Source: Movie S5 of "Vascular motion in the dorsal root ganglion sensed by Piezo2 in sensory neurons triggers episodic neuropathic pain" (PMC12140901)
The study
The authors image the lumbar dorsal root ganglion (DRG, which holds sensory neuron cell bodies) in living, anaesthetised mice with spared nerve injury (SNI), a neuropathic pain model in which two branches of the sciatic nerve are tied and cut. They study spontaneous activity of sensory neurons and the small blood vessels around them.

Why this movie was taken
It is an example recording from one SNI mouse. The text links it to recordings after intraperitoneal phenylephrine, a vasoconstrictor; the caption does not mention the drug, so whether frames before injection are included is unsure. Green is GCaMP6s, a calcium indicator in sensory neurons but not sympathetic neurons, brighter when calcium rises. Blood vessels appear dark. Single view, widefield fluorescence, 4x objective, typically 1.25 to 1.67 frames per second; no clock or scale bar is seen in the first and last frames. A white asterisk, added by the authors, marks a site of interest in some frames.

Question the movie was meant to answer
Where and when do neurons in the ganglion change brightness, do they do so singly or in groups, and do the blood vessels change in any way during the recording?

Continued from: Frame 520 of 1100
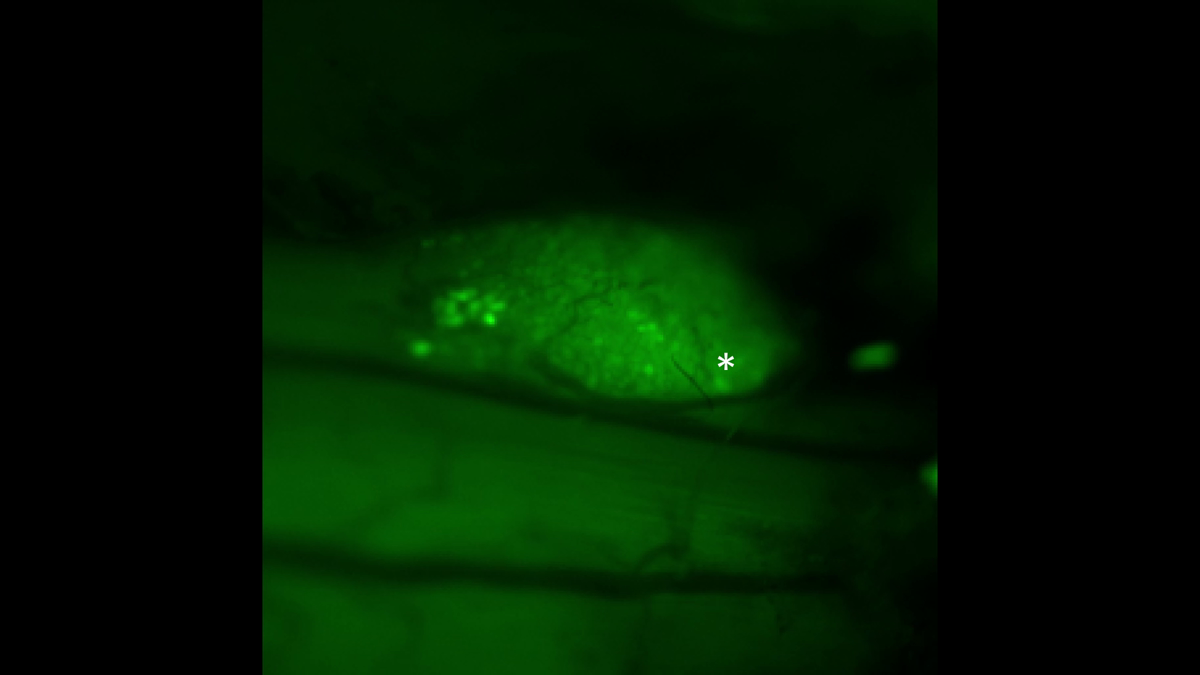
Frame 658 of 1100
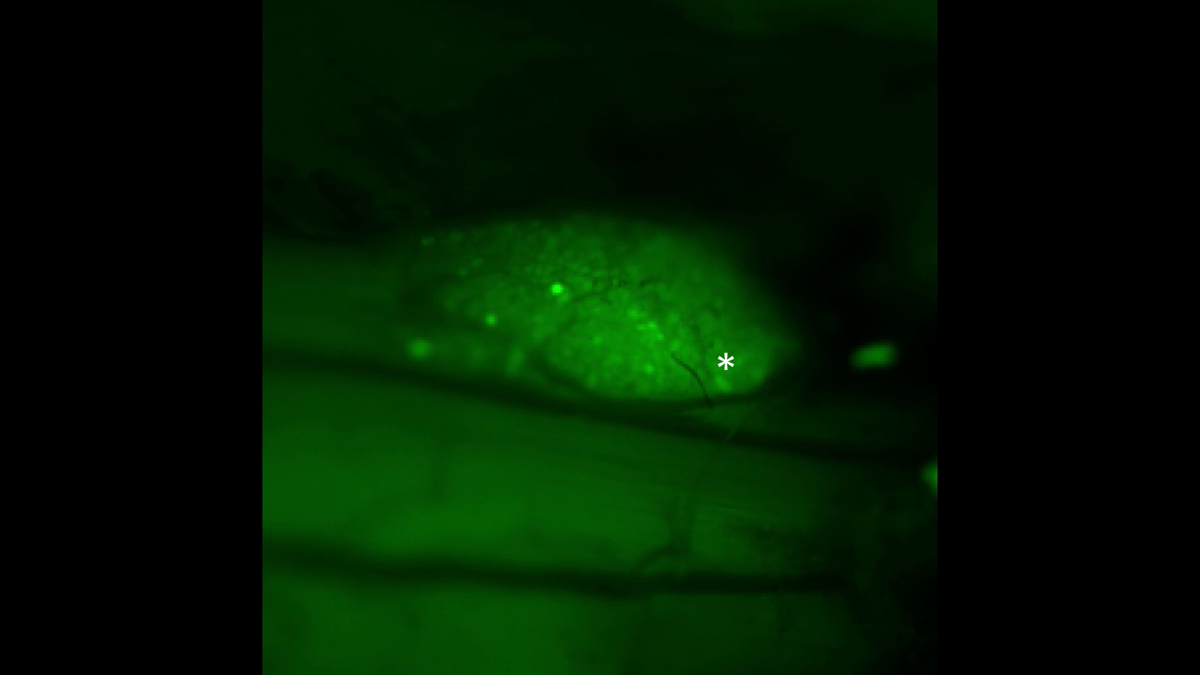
Group firing in the sensory neurons now moves from site to site. As the tapered-end cluster fades, one soma beside the fine branching vessels lights up by frame 535, and three or four are bright there by 543. A separate pair beside the marginal vessel, toward the blunt end, is also active by 543 to 551. By frame 566 the strongest cell has dimmed while several neighbours farther from the tapered end are bright. All are near baseline by 589. The stepwise recruitment would fit a slow diffusible or glial signal, or a changing vascular influence, but the simultaneous pair suggests that more than one focus can ignite independently.

After a lull to about frame 651, one soma by the vessels flares by 655 and has a weaker neighbour by 658. Its position matches the soma that lit up first at frame 535, so the same neuron leads again. A diffuse patch across the marginal vessel also brightens, perhaps a deeper neuron.

The thin vessel near the asterisk bows between about frames 547 and 551, but its inner tip stays where the straightening had carried it, so the earlier movement is only partly undone. It then looks darker than before while the deeper vessel beside it does not, so it may hold more blood, though its changed course could contribute.

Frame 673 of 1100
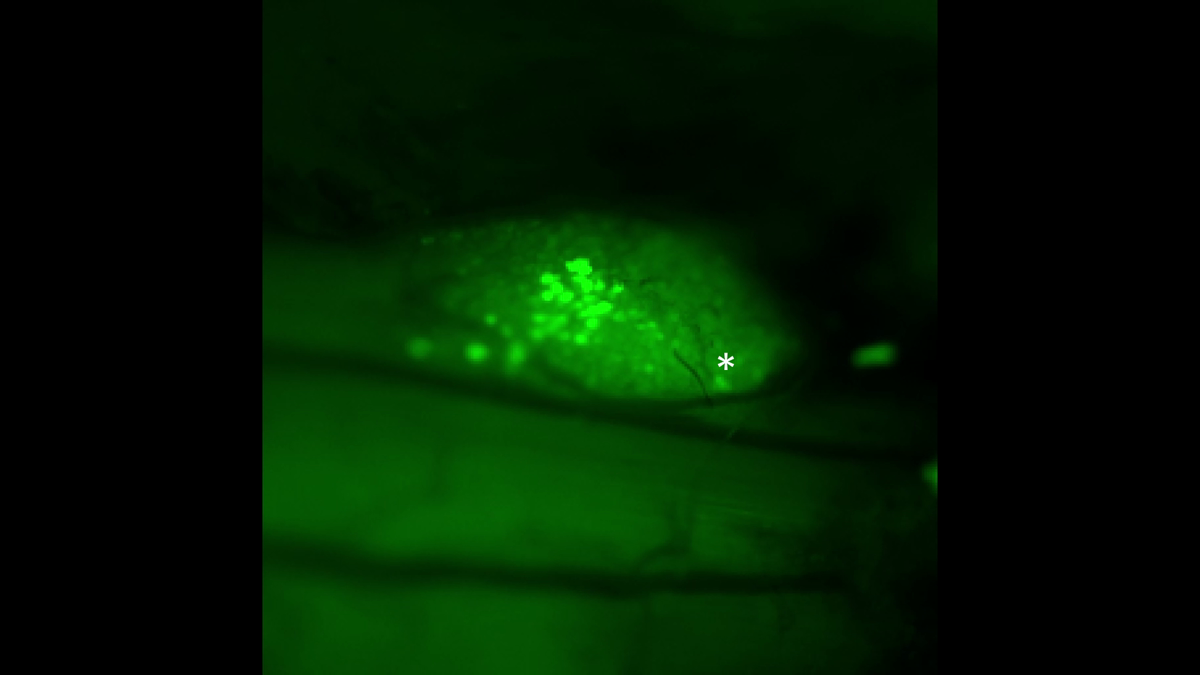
Sensory neurons around the branching vessels are recruited into the largest group burst yet, and because the sampling is finer here, the order is visible. The soma that flared at frame 658 is joined by close neighbours and one separate cell by frame 661. A handful are bright at frame 665, then roughly fifteen by frame 668 and over twenty by frame 673, toward both margins. The earlier "almost alone" cell was thus the first of a group.

Recruitment accelerates over about 9 to 12 seconds, and early cells stay bright. This is far slower than electrical spread and fits a building local signal, perhaps potassium, ATP or satellite-glia coupling. Silent cells initially lie between active ones, so it is not a simple wavefront; differing thresholds or a shared vascular trigger remain possible.

Across the marginal vessel, one soma climbs steadily while the elongated patch peaks earlier and eases, suggesting separate foci. No vessel clearly narrows, although bright cells obscure the nearest fine branches.

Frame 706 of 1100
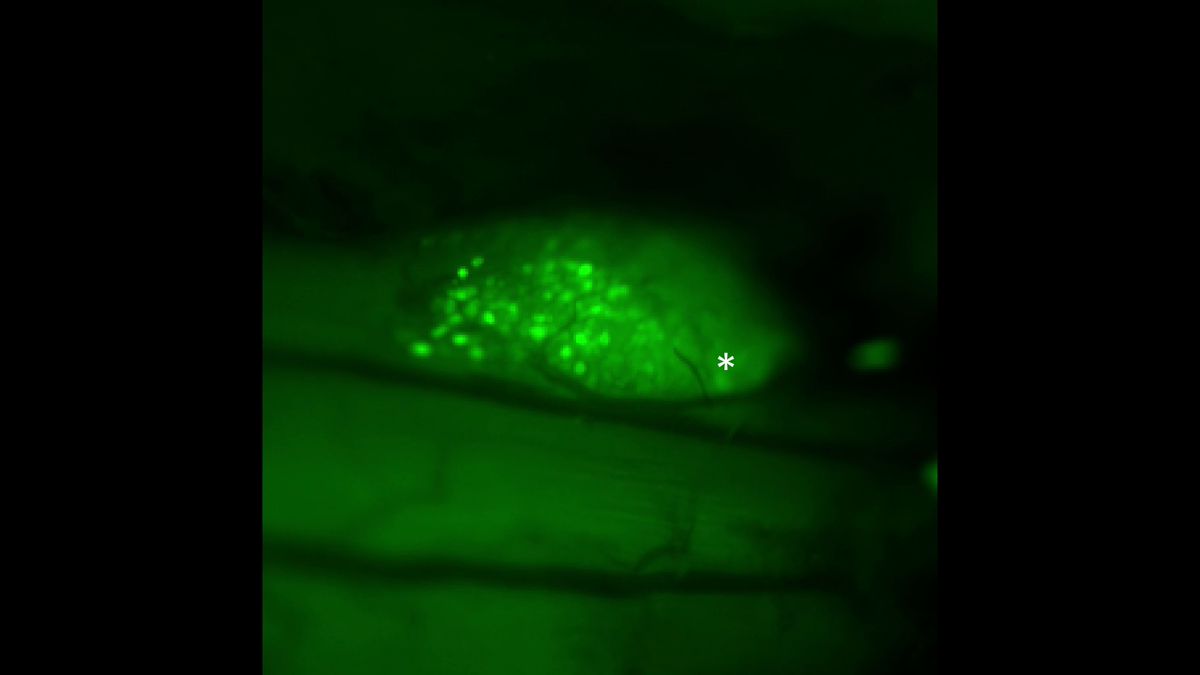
The burst in the sensory neurons keeps growing around the branching vessels to about frame 679, then activity spreads into the tapered end as the first group winds down. At least a dozen somata there become distinct, a few by frame 684, more by 689 to 695, and a pair at the far margin only at 701 to 706. The tapered end also sharpens, mainly by frame 684, so some cells may merely come into focus. The late pair brightens after that, so refocusing alone is a poor explanation.

Recruitment over roughly 20 seconds suits a slow relay, perhaps potassium, ATP or satellite-glia signalling, though a shared vascular influence remains possible. Compared with the previous burst, this one has a clearer overall direction, but silent cells remain within it. The early group dims unevenly, so its neurons probably stop firing or clear calcium at different times.

As those somata fade, the fine vessel between them reappears without obvious narrowing, and the larger vessels keep their calibre.

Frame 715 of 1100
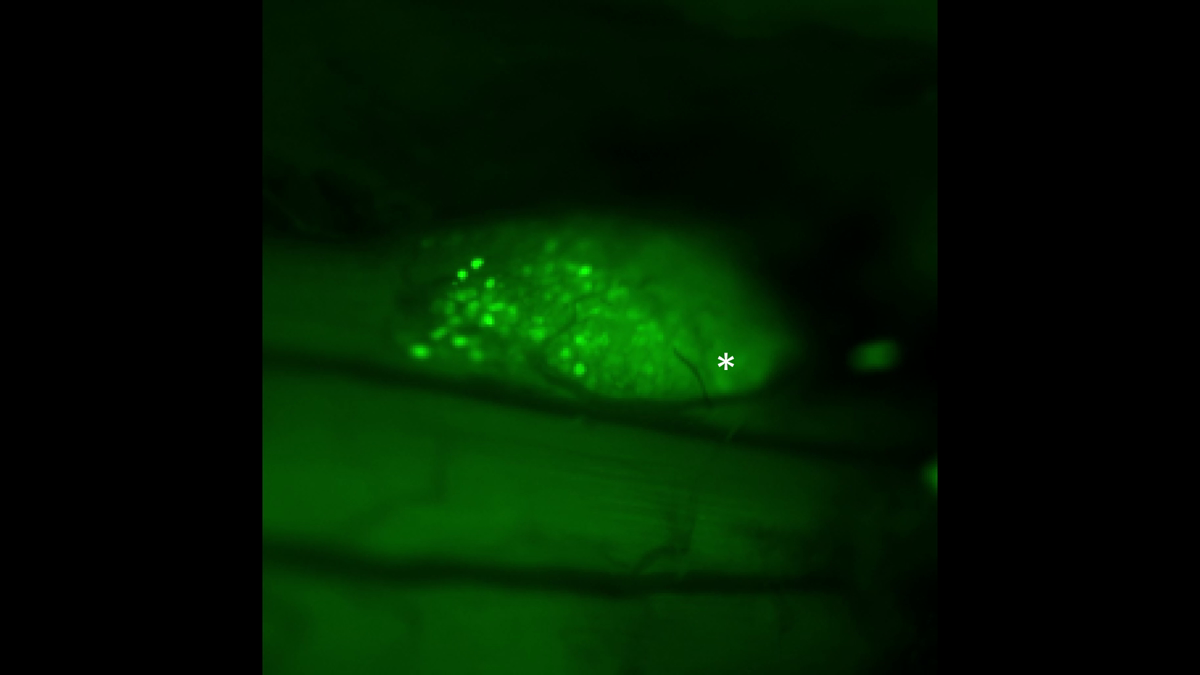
The burst is now ending around the branching vessels while its last recruits fire at the far margin of the tapered end. Over about 5 to 7 seconds, most of the early neurons lose GCaMP6s signal together, so their firing has probably slowed enough for calcium clearance to win. One soma near the marginal vessel holds its signal or even gains a little as its neighbours fade, so shutdown is set partly cell by cell.

In the far-margin pair, the initially weaker soma brightens until it matches or exceeds its partner, and a third soma close by becomes distinct by frame 711. Many other tapered-end cells hold steady or begin to dim, so refocusing is a poor explanation. Recruitment has slowed to a few cells at this edge, as if a slow local signal were running out of excitable neurons or fading, though late independent firing is possible.

The fine vessels show no clear narrowing; the central one is easier to see mainly because nearby somata have dimmed.

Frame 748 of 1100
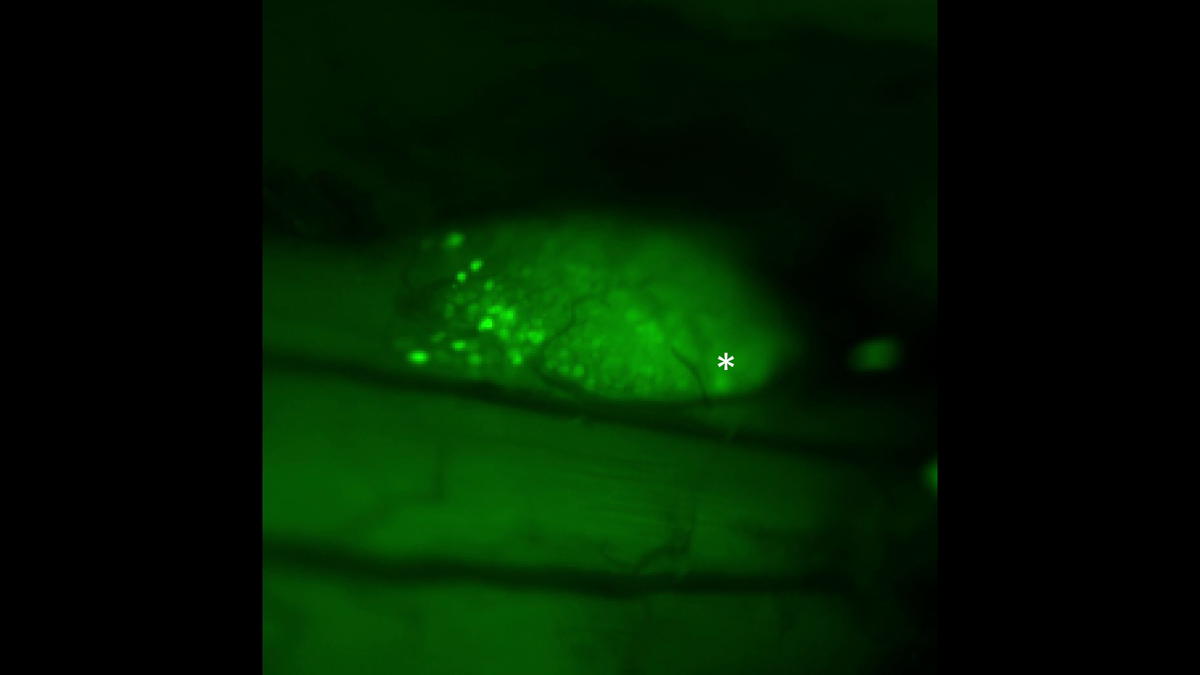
The sensory neurons around the branching vessels finish their burst, but the tapered end keeps recruiting cells, so the last note was too quick to suggest that the spread was running out. Most of the early group is near baseline by frame 737. The holdout soma beside the marginal vessel fades last, mainly between frames 726 and 743, consistent with cell-by-cell shutdown.

Meanwhile, a soma beyond the far-margin pair appears around frame 731 and brightens to 748. Another lights up by 731 near the ganglion's opposite edge, and a tight group in the middle of the tapered end intensifies by 743 to 748 as some neighbours dim. New activity therefore lies on both sides of and within the active patch, which a single outward front would not produce. Repeated local ignition, perhaps through potassium, ATP or satellite glia, fits better, though independent firing is possible.

The branching and marginal vessels stand out more as adjacent somata dim, without clear narrowing.

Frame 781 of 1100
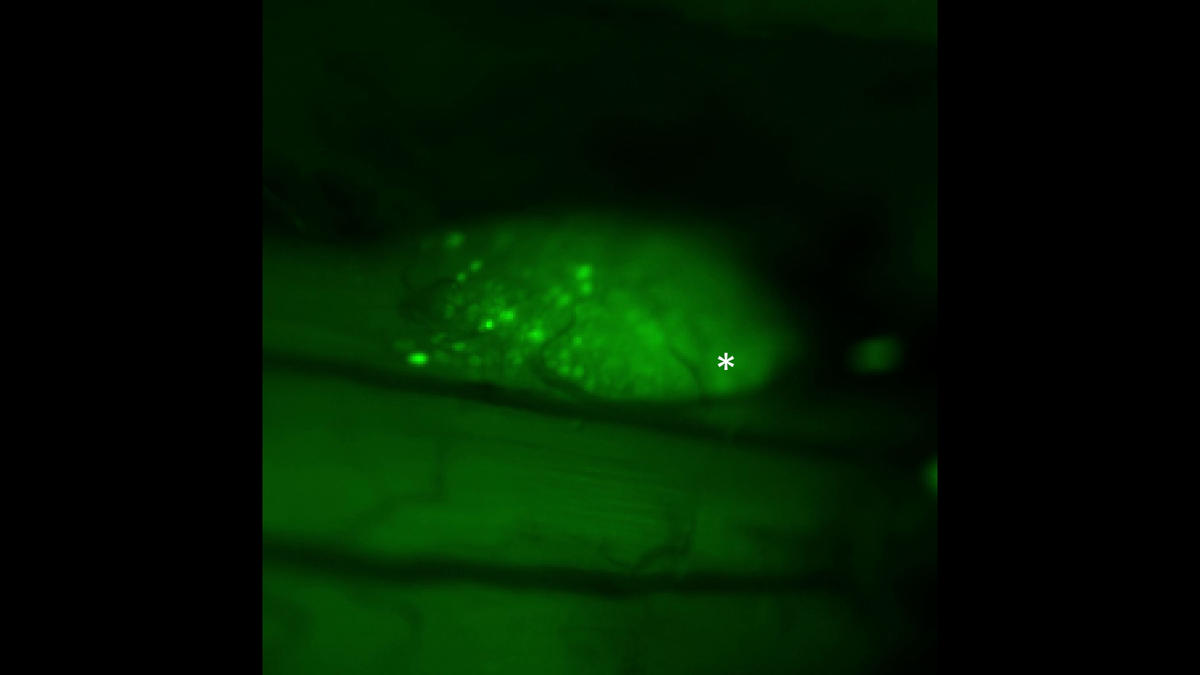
The sensory neurons at the tapered end are winding down while separate groups ignite around the branching and marginal vessels. The tapered-end somata, including the far-margin pair, lose GCaMP6s signal gradually from about frame 753. A few in the middle of that patch and one at its edge stay bright, so calcium is cleared at different rates or some cells keep firing.

Two neighbouring somata on the far side of the branching vessels emerge by frame 775 and are bright by 781, when weaker cells extend from them toward the tapered end. Several somata just inside the marginal vessel also brighten, including one that began the cluster there near frame 148, so the same site is active again. The rise of the pair over roughly 4 to 8 seconds, with quiet cells between the foci and much of the fading patch, is hard to explain by one continuous wave. More than one local trigger is more likely, perhaps potassium, ATP or satellite-glia signalling, or delayed recruitment by the earlier burst.

The fine vessel near the asterisk looks fainter at frame 781, but the blunt end blurs too, so constriction is unproven. The large vessels show no clear calibre change.

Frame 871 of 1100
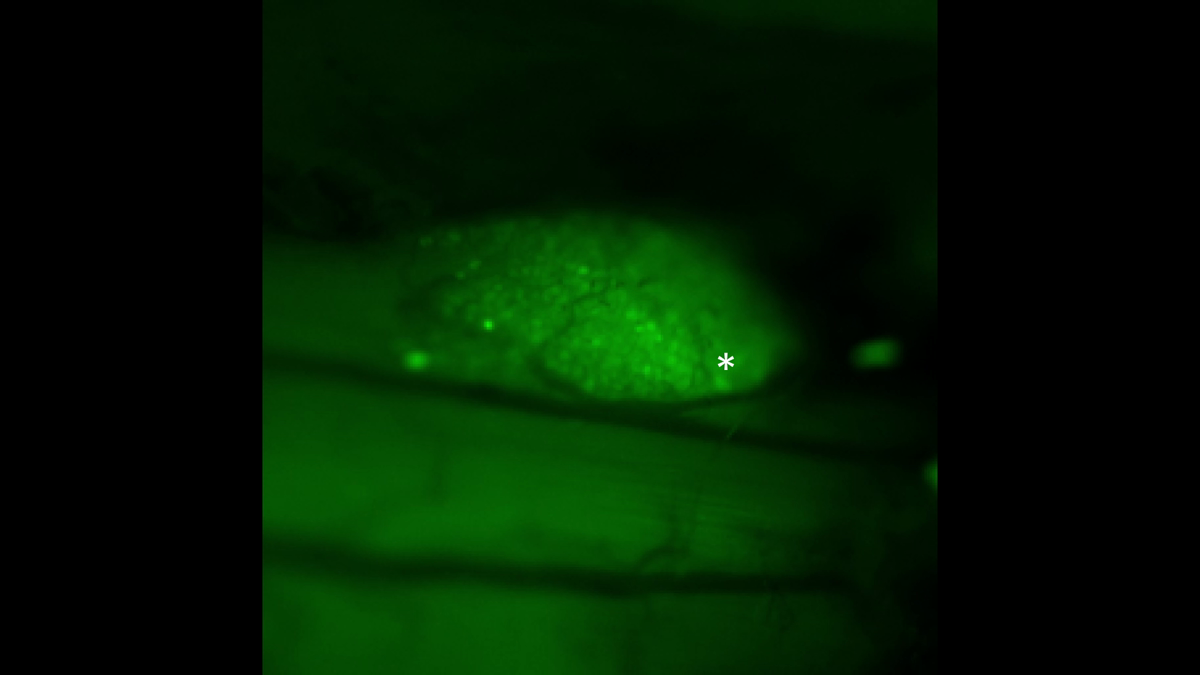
The sensory neurons finish their grouped firing, and then the thin vessel beside the asterisk empties or withdraws. The pair beyond the branching vessels stays bright to about frame 796, dims by 811 and nears baseline by 826, as do the cells beside the marginal vessel, while the persistently bright soma in the tapered end remains.

The thin vessel is a dark, continuous line through about frame 831. By 837 to 843 its middle becomes darker and wider while the stretch near the ganglion's edge thins. Over the next 16 frames, about 10 to 13 seconds, the dark line fades from its inner part toward the edge; only a stump remains at 853 and nothing by 859 or 871. This sequence looks like blood bunching and then draining toward the larger vessel, as smooth-muscle or pericyte contraction or loss of upstream flow could cause; recoil of the vessel itself is also possible, since it had moved before. Defocus is a poor explanation, because the vessel was visible at 775 to 781 when this end was more blurred. The deeper forked vessel in the same place, the branching vessels and the marginal vessel all persist, so the change is local.

Somata beside the lost vessel look slightly brighter at frame 871, probably early activity, though sharper focus could contribute.

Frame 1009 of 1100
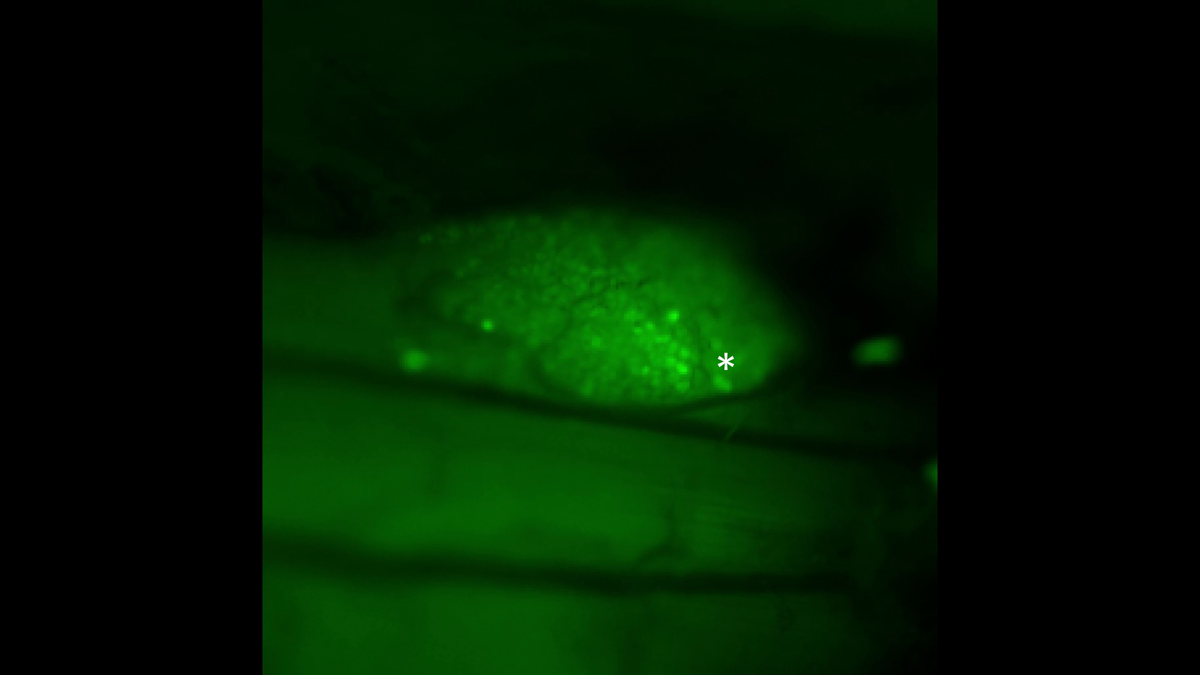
Sensory neurons flanking the site of the lost thin vessel now fire as a group. Several somata packed on one side, starting near the ganglion's edge, rise from about frame 873 and are intensely bright by 877 to 881. Others join at 887 to 893, including one across the vessel's former course. The burst thus begins about 10 to 13 seconds after the vessel has gone, or 20 to 25 seconds after it starts to fade. This is a second pairing of a change in this vessel with firing beside it: the same neurons fired after it jumped inward at frame 215. Lost perfusion or mechanical tugging on the neurons are possible triggers, though coincidence is not excluded. A different cell led the earlier burst, so no single pacemaker neuron need start them.

Most cells have dimmed by frame 917 and are near baseline by 940. The thin vessel does not come back. The dark line visible near the asterisk is the deeper forked vessel, which lay there before the thin one moved over it, so reperfusion is not shown.

From about frame 997 several of the same neurons fire again, more weakly, and are still bright at 1009, while the cell across the vessel responds only slightly. No vessel change precedes this repeat, so residual excitability may be enough.

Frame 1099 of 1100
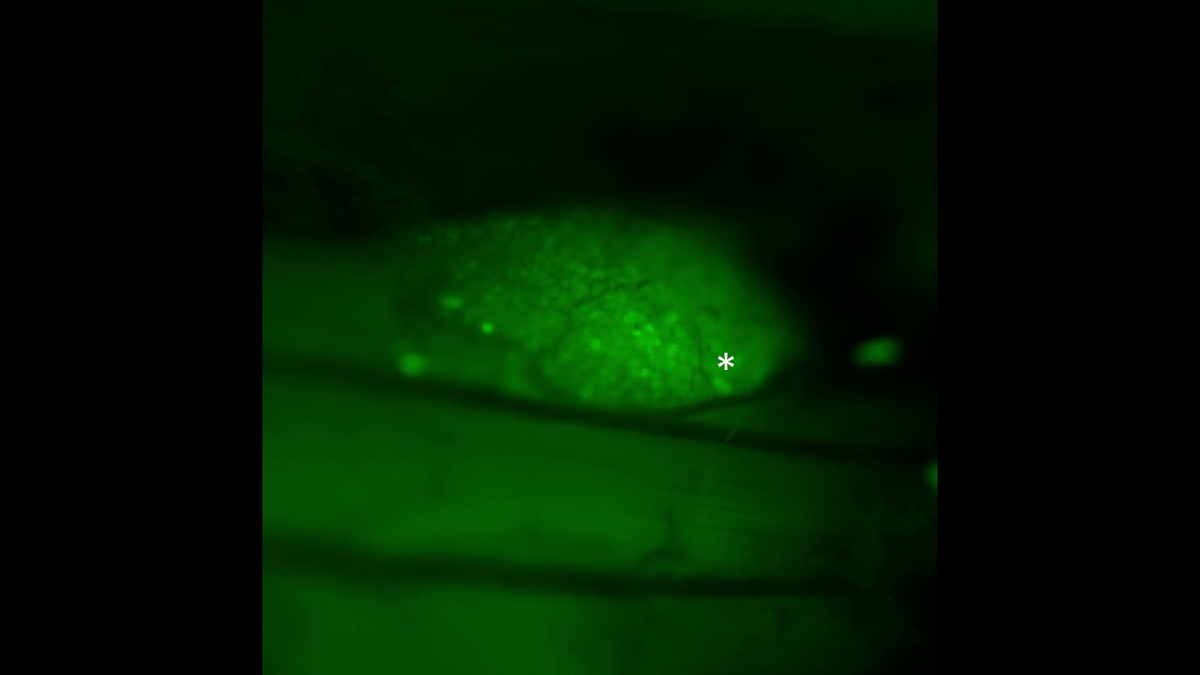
The sensory neurons beside the asterisk end their weaker repeat burst, and this part of the ganglion returns towards baseline. The packed group loses most of its GCaMP6s signal by about frame 1024, while one soma set slightly apart, towards the branching vessels, stays bright then and dims by 1039. Its later decline suggests longer firing or slower calcium clearance. Several nearby somata keep a modest signal to the end, perhaps from residual firing.

The thin superficial vessel remains absent to the last frame, so its closure or withdrawal is lasting within this recording, and the neurons under its former course have fired and fallen silent without it. The deeper forked vessel stays visible throughout, easier to see as its neighbours dim. This burst therefore ends without visible vessel movement or refilling, so a vessel event does not appear necessary for every episode.

At the tapered end, an elongated signal emerges by frame 1084 and strengthens by 1099. Its place and shape match the adjoining pair that was active at frame 1 and led the burst near frame 505, so the same neurons are probably firing again. Nearby somata change little, so refocusing is less likely. The large vessels keep their calibre, and the recording closes with spontaneous activity still shifting between sites.

